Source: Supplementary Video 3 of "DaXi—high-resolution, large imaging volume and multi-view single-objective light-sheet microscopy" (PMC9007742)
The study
The authors build a light-sheet microscope that illuminates and images through one objective near the sample, and test it on living samples including zebrafish embryos and Drosophila egg chambers.

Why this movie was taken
It is a long recording of one zebrafish embryo, starting at roughly 10 hours postfertilization (hpf). The line tg(h2afva:h2afva-mCherry) labels nuclei. The embryo lies in 0.1% agarose with tricaine at 28 °C. Two views per time point, 2,200 × 800 × 300 µm, were taken every 30 s for 9 h, 1,079 time points (the caption gives the end as 18 hpf, which does not quite fit 9 h). The movie opens with a title card. Left: the embryo, apparently a projection, colour-coded for depth (blue 0 to red 263.7 µm), not for different markers; clock in minutes, scale bar 200 µm. Right: magnified boxed regions 1 and 2, labelled with one depth each (116.4 and 146.4 µm in the last frame), apparently coloured by brightness; scale bars 100 µm. Layout between the first and last frames was not checked.

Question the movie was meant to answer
How do the embryo's shape and the arrangement of its nuclei change over this period, and can they be followed throughout?

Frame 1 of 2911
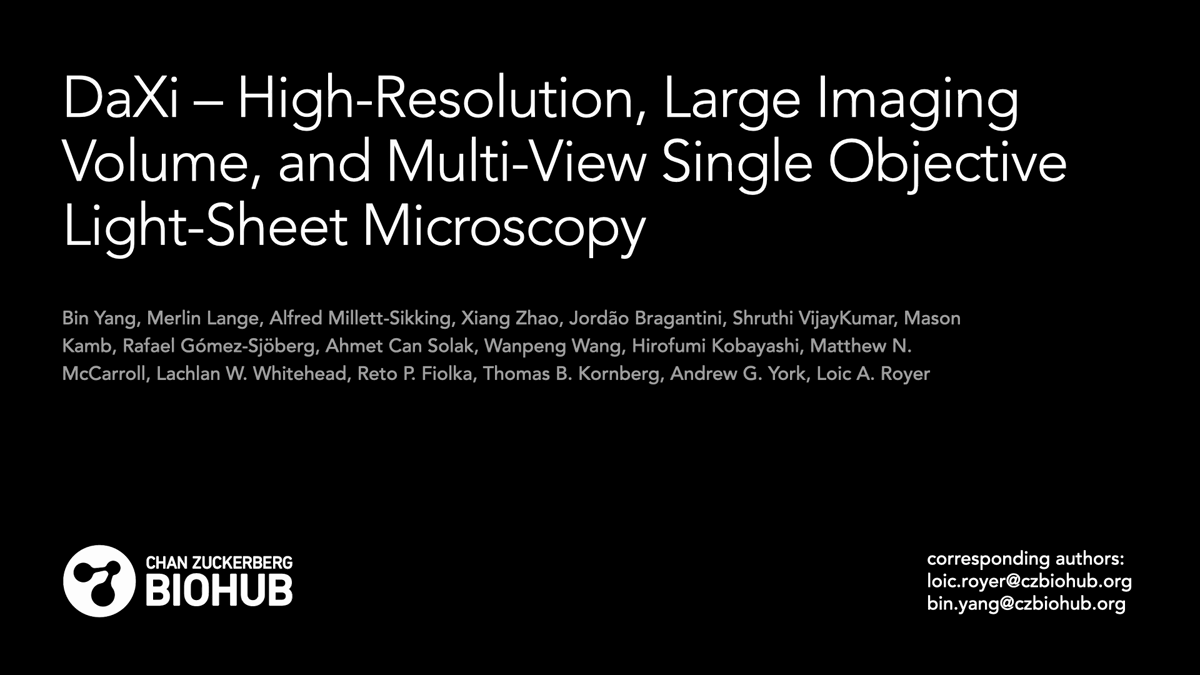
The system is a living zebrafish embryo at about 10 hours postfertilization, when gastrulation is ending and the body axis is being built. In embryos of this age, the germ layers have spread over the yolk, and convergence and extension draw cells toward the dorsal midline while lengthening the axis. Over the following hours the neural plate normally thickens into a keel and rod, the notochord forms beneath it, the paraxial mesoderm splits into somites roughly every 30 minutes at 28 °C, and the tailbud feeds the growing trunk and tail.

The histone fusion H2afva-mCherry sits in chromatin, so it marks the nuclei and condensed mitotic chromosomes but leaves membranes and cytoplasm dark. Tissue boundaries must therefore be inferred from how nuclei pack and align. Tricaine blocks voltage-gated sodium channels, suppressing the muscle twitching that would begin late in this window, while soft 0.1% agarose should let the axis elongate. Sampling every 30 s is fast enough to follow nuclei through divisions that last many minutes, and so to ask how individual movements add up to body shape.

Only the title card is shown, so the embryo's actual starting stage, orientation and health cannot yet be judged.

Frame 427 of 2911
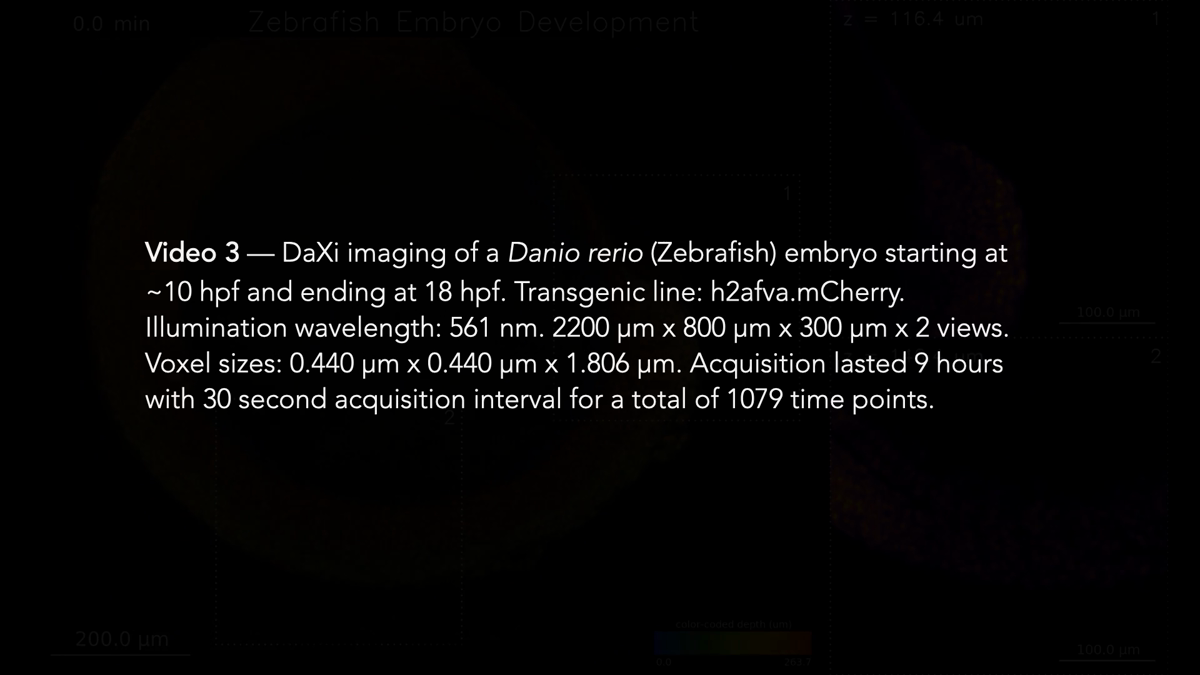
The embryo has not developed over this interval: the clock only now reads 0.0 min, and its first image is just emerging behind the caption. Even so, the H2afva-mCherry nuclei already form a broad, curved band around a dark interior. That fits an embryo near the end of gastrulation, whose cells wrap around a large yolk. The yolk itself is a store of protein and lipid without scattered nuclei; in zebrafish its own syncytial nuclei lie near its surface, so the middle should stay dark, although poor light penetration could darken it further.

The signal is too faint to separate head from tailbud, or to see somites or divisions. The two magnified regions sample different stretches of the band, but their identities have to wait for clearer frames.

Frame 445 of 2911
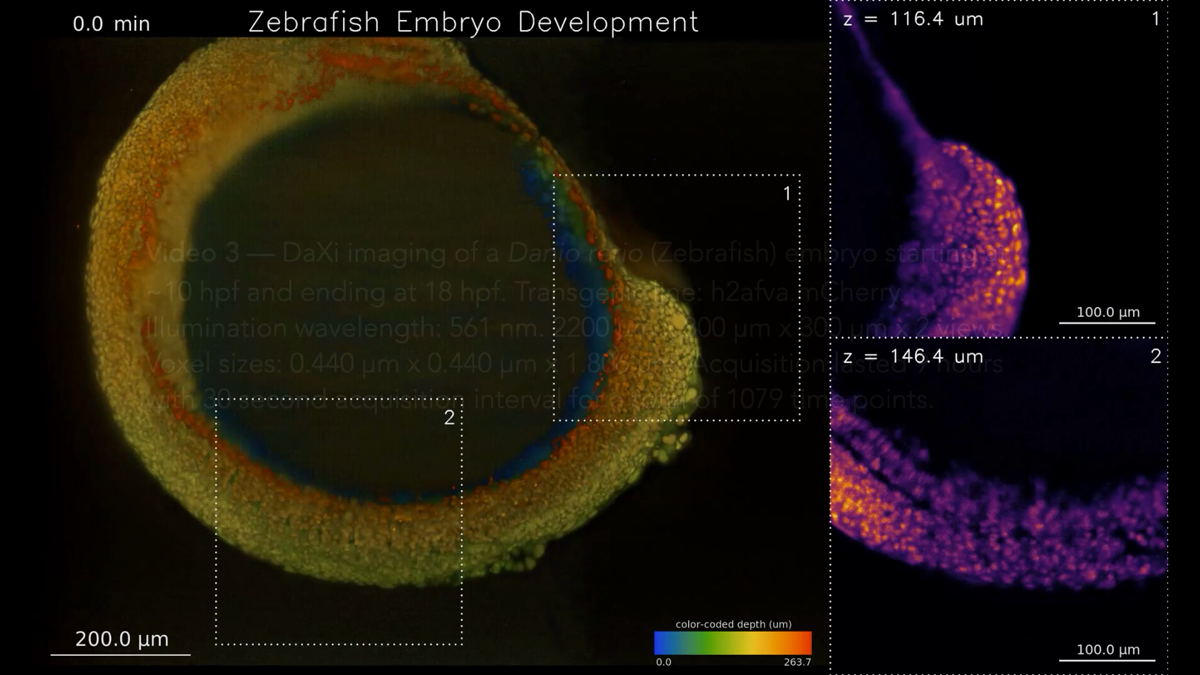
The embryo is still at time zero, so nothing has developed, but its body plan is now readable. It wraps most of the way round the yolk, and one end forms a blunt, nucleus-dense swelling (region 1), most likely the tailbud that will supply cells for the posterior body. The broader opposite end is then probably the head. Only a thin sheet with few nuclei crosses the yolk between them, presumably enveloping layer and yolk syncytial layer.

In the whole-embryo view, at least five narrow clefts, roughly 45 µm apart, already cut across the trunk's paraxial mesoderm. These are probably somite borders, so the embryo is several somites old and past the close of gastrulation, older than the nominal 10 hours.

In the single optical plane of region 2 the somites are not evident. There, a nucleus-free cleft separates a thick outer layer, probably neural plate or keel, from a thinner layer against the yolk, probably notochord or other mesoderm. Loose, rounded cells bulge from the surface near the tailbud; they may be shed, dying or lifted skin cells, so they bear watching.

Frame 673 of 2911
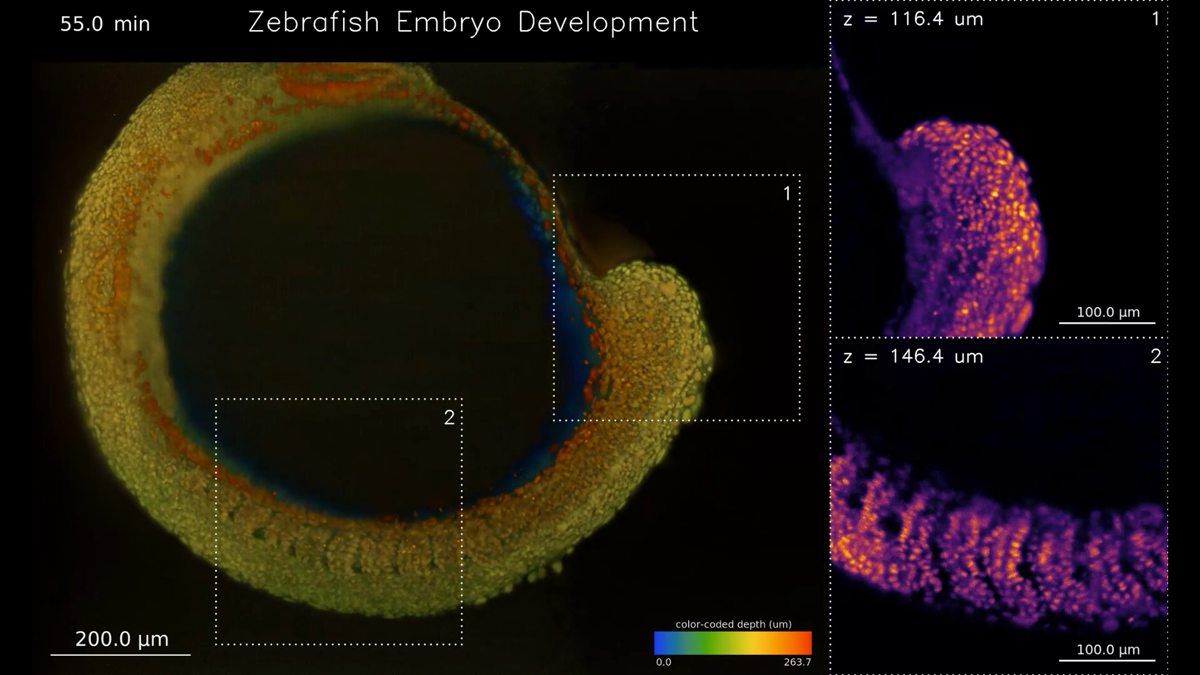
The trunk's paraxial mesoderm now shows clear segmentation in the magnified plane. Where a cleft separated two continuous layers (region 2), a row of at least six somite-like blocks lies between narrow nucleus-free gaps, with nuclei lined up along many of the borders. In zebrafish somites, border cells become epithelial around a looser core, helped by Eph/ephrin signalling and fibronectin, which fits this alignment.

Most blocks become recognisable here within about 30 minutes, too fast for one somite per half hour. Similar clefts were already present in the whole-embryo view at time zero, so tissue shifting through this fixed plane, along with sharpening borders, revealed existing somites. The row also slides slowly tailward, by about 10 µm.

The tailbud grows steadily into a rounder lobe, its tip advancing and the notch against the yolk deepening. Convergence, extension and cell rearrangement probably drive this; division may contribute. Of the loose surface cells near it, the outermost few vanish within about 20 minutes. Others, with large smooth nuclei, settle flush into the contour and so are probably skin cells rather than dying ones.

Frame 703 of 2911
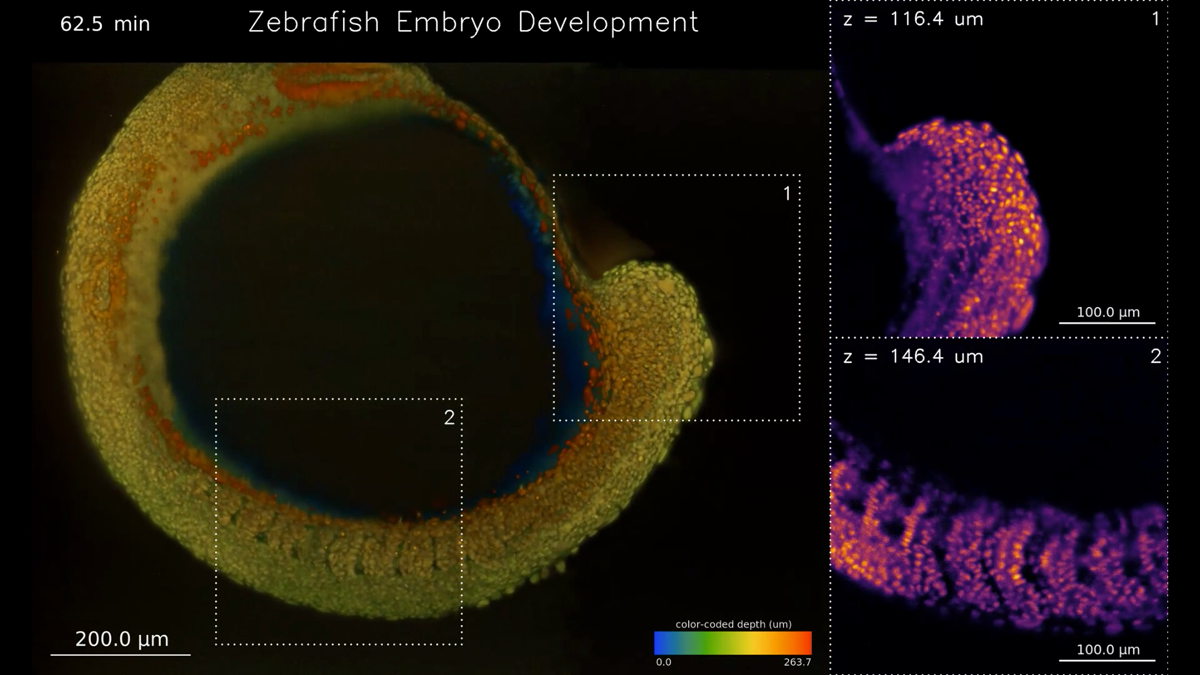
The segmented trunk is in a holding phase: the somite-like blocks keep their borders, and no additional block is clearly completed in these 7.5 minutes. That is expected if a new somite pair forms only about every half hour, and formation happens nearer the tailbud than most of this row. The stacked nuclei along the borders stay aligned while the whole row barely shifts, so they mark lasting tissue boundaries rather than chance groupings. Cells there are probably held in place by adhesion to fibronectin-rich matrix and by Eph/ephrin repulsion between neighbouring blocks.

At the tailward end of the row, a faint gap sharpens on the yolk side. It may be a border maturing, but tissue drifting slightly through this plane could look the same.

The tailbud keeps its rounded outline and its tip advances hardly at all, so its outgrowth, obvious over the past hour, is too slow to resolve here.

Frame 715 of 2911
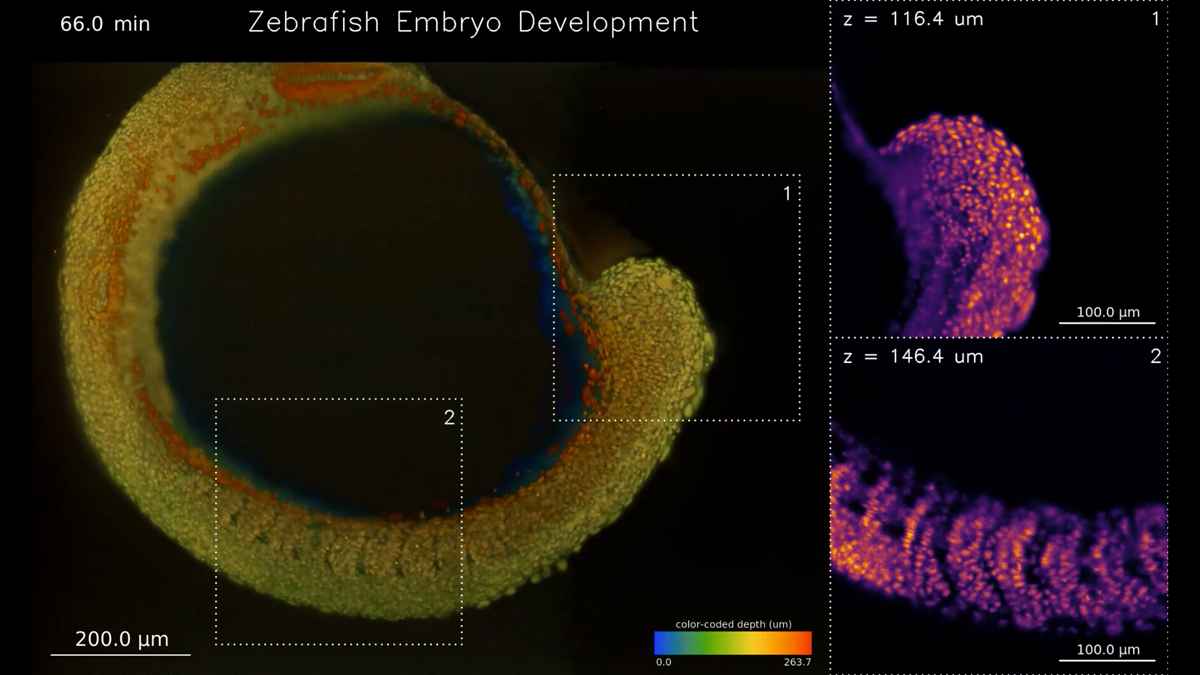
The embryo does not visibly change its form in these 3.5 minutes. The somite-like borders hold, and the tailbud's tip stays almost where it was. The next somite border and any measurable tail growth should need tens of minutes. A brief loss of nuclear signal across the trunkward part of the tailbud reverses fully with the tissue shape unchanged, so it is an imaging dropout rather than cell loss.

The stillness lets the head be read better. Nuclei near the front outline a long, slit-like oval, probably an optic vesicle, the outpocketing of forebrain that becomes the eye. Farther back, between it and the somite row, a smaller oval ring of nuclei is probably the otic placode or early vesicle, the future inner ear beside the hindbrain. Together they support the earlier head and tail assignment and a mid-somite stage rather than the end of gastrulation, though nuclei alone cannot confirm either organ.

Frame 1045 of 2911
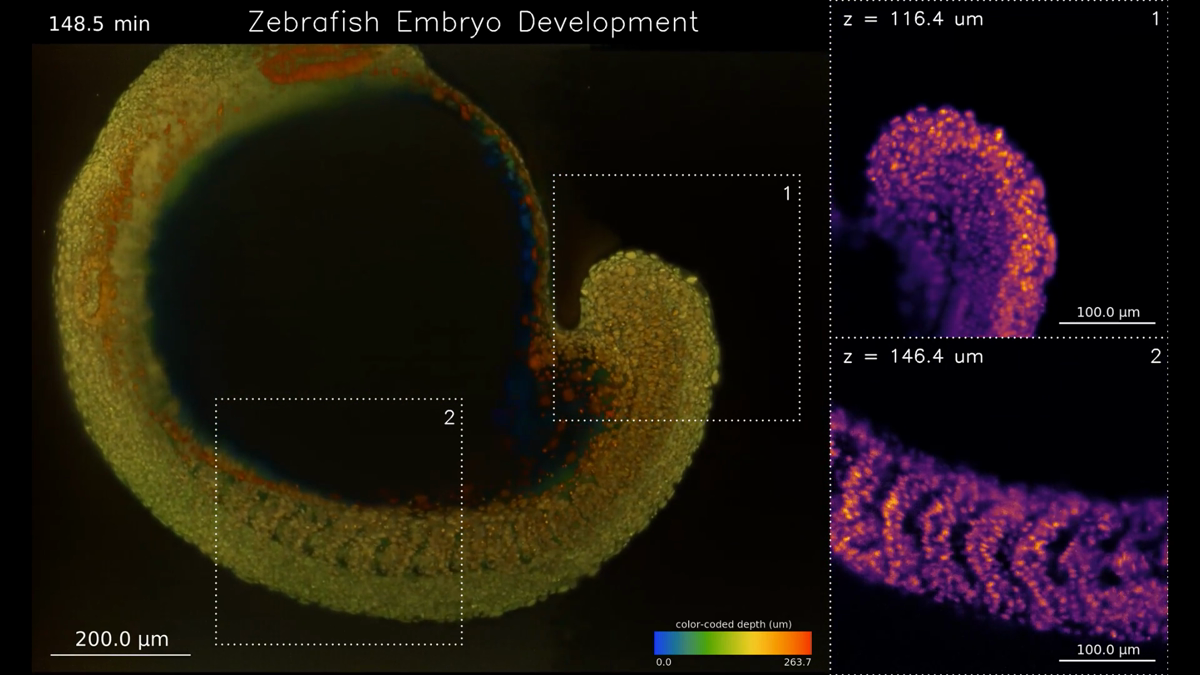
The trunk is reshaping its somites while the tail frees itself from the yolk. Over these 82 minutes the block borders, nearly straight at first, bend gradually into shallow chevrons, apparently pointing toward the head, while their aligned nuclei and gaps persist. The segments therefore deform as intact units instead of dissolving. Other zebrafish work links chevron shape to early muscle elongation and to shear against the notochord and neighbouring tissues; nuclei alone cannot show which acts here.

The tailbud lengthens and curls over the yolk, and its notch deepens steadily into an open cleft, widest in the last half hour. Behind its tip, a dense outer band separates from a dimmer inner one, probably neural tissue over notochord or mesoderm, although a shift through the plane may exaggerate the contrast. Sparse nuclei spread across the tail's base, probably yolk syncytial or skin nuclei, where the yolk may be starting to narrow into its extension.

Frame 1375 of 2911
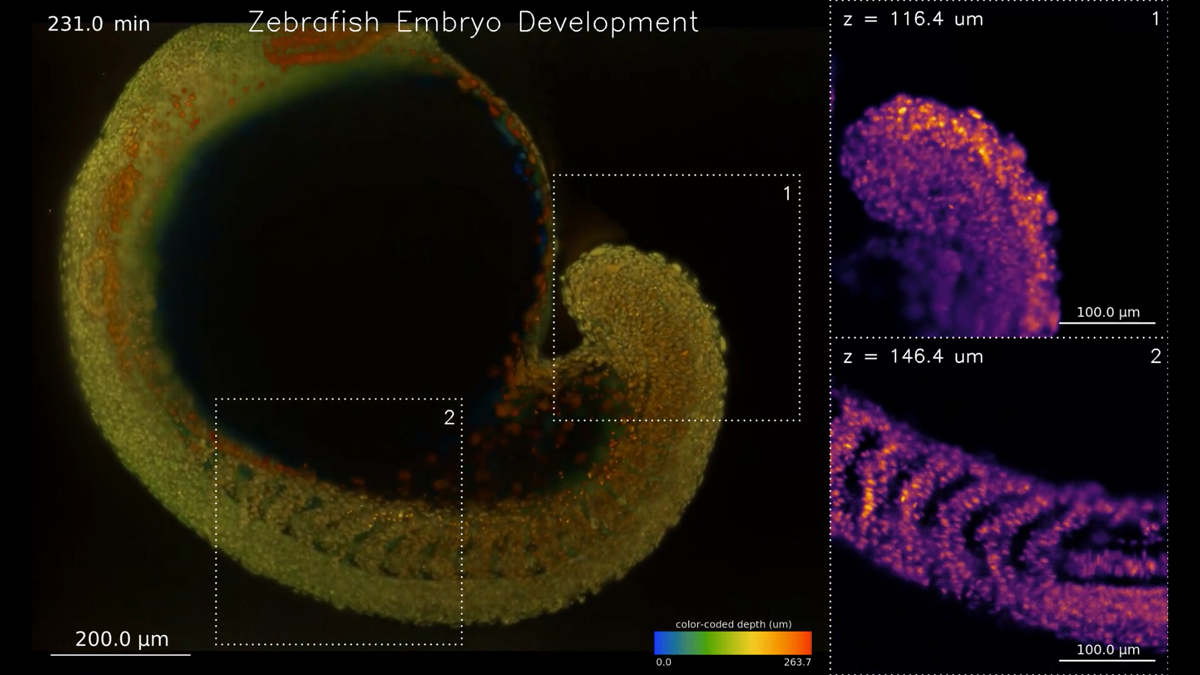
The embryo is lengthening its tail while beginning to shape the yolk beneath it. The tail curls farther over, its tip moving about 25 µm toward the yolk, mostly in the second half of these 82 minutes. At the tail's base, the pocket of sparsely nucleated yolk lengthens between trunk and yolk ball, strengthening the case for a forming yolk extension. Constriction by surrounding tissue, trunk growth or both could drive this.

In the trunk, the segments deepen into stronger chevrons and slide about 15-20 µm tailward. At the row's tailward end, a lengthwise strip of crosswise nuclei appears between long nucleus-free slits and reaches farther headward, against that slide. This is probably the notochord or another midline tissue that the fixed plane is reaching, rather than somites having changed into it.

On the tail's outer surface, a skin cell appears to divide. Its long, flat nucleus shortens and becomes intense at about 160 min, bulges outward as a compact mass, and separates at about 205 min into two masses. Both remain in the surface, and one becomes a smooth, rounder, dimmer nucleus. About 45 minutes of condensation is slow for mitosis, so this may be a delayed division of a large enveloping-layer cell; a fragmenting dying cell fits the smooth recovery less well.

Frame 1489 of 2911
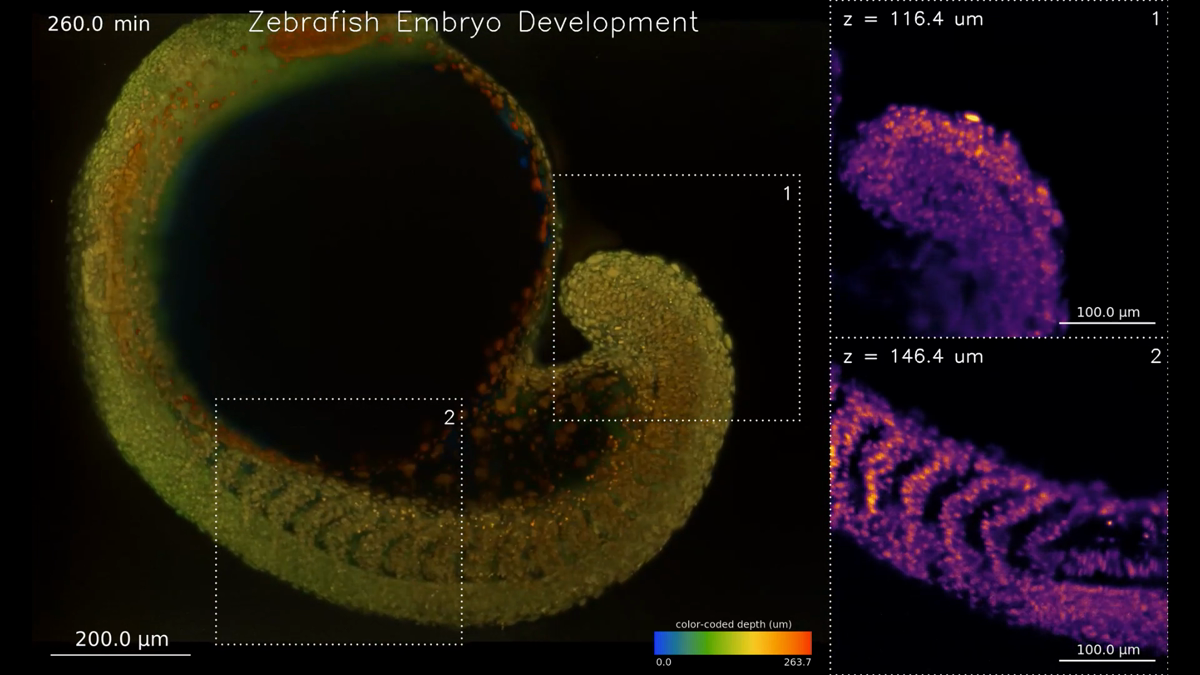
The embryo is refining its existing trunk and tail tissues more than lengthening over these 29 minutes. The trunk segments keep their borders, and those nearest the tail deepen from shallow arcs into sharper V's still pointing headward, so bending continues as differentiation probably proceeds. Just tailward, the slits widen into a nucleus-poor space on the yolk side of a tight row of nuclei, many elongated across the body axis. That fits notochord cells stacked like coins, perhaps beginning to vacuolate, though floor plate or adaxial muscle precursors could look similar, and a shifting plane probably contributes. Near the end, a small, compact, intense point stands at the edge of that space.

The tail curls slightly closer to the yolk without clear outgrowth, since part of its displacement is shared by the whole embryo. A fine gap now separates its outermost layer from deeper tissue. One flat, strongly labelled nucleus on its outer surface dims around 240 min and is intense again from about 250. Duration alone does not exclude mitosis, since the dividing surface cell stayed condensed for about 45 minutes, but this nucleus lies flat and does not bulge, so it is probably an interphase skin nucleus or a dying cell. The late dimming spans several tissues, so it suggests imaging rather than chromatin loss.

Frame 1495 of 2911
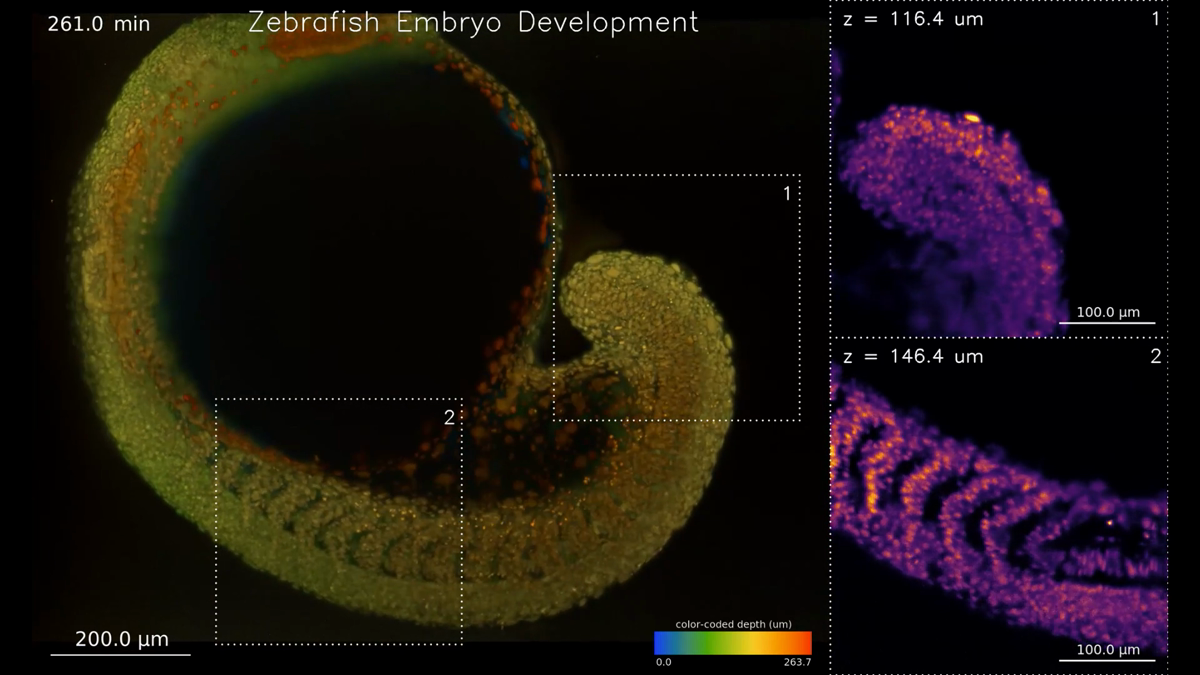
The embryo keeps its form over this single minute, as expected when a somite pair takes about half an hour to form and the tail grows only tens of micrometres per hour. The chevrons, the tight row of probable notochord nuclei and the tail's curl all hold their places, so individual cells are barely rearranging on this timescale.

The flat, strongly labelled nucleus stays on the tail's outer surface, still attached and no rounder. That is unlike the surface cell that bulged outward before separating in two, and neither confirms nor excludes a dying skin cell.

Beside the stacked row, at the edge of the nucleus-poor space, the compact point of H2afva-mCherry stays intense, as it has for several minutes, and fainter compact bodies lie farther tailward. A lasting, compact point suits condensed chromatin in a dying cell somewhat better than a nucleus just entering this thin plane. Division remains possible on this timescale; paired daughter chromatin sets would support it, and lasting fragments would support death.

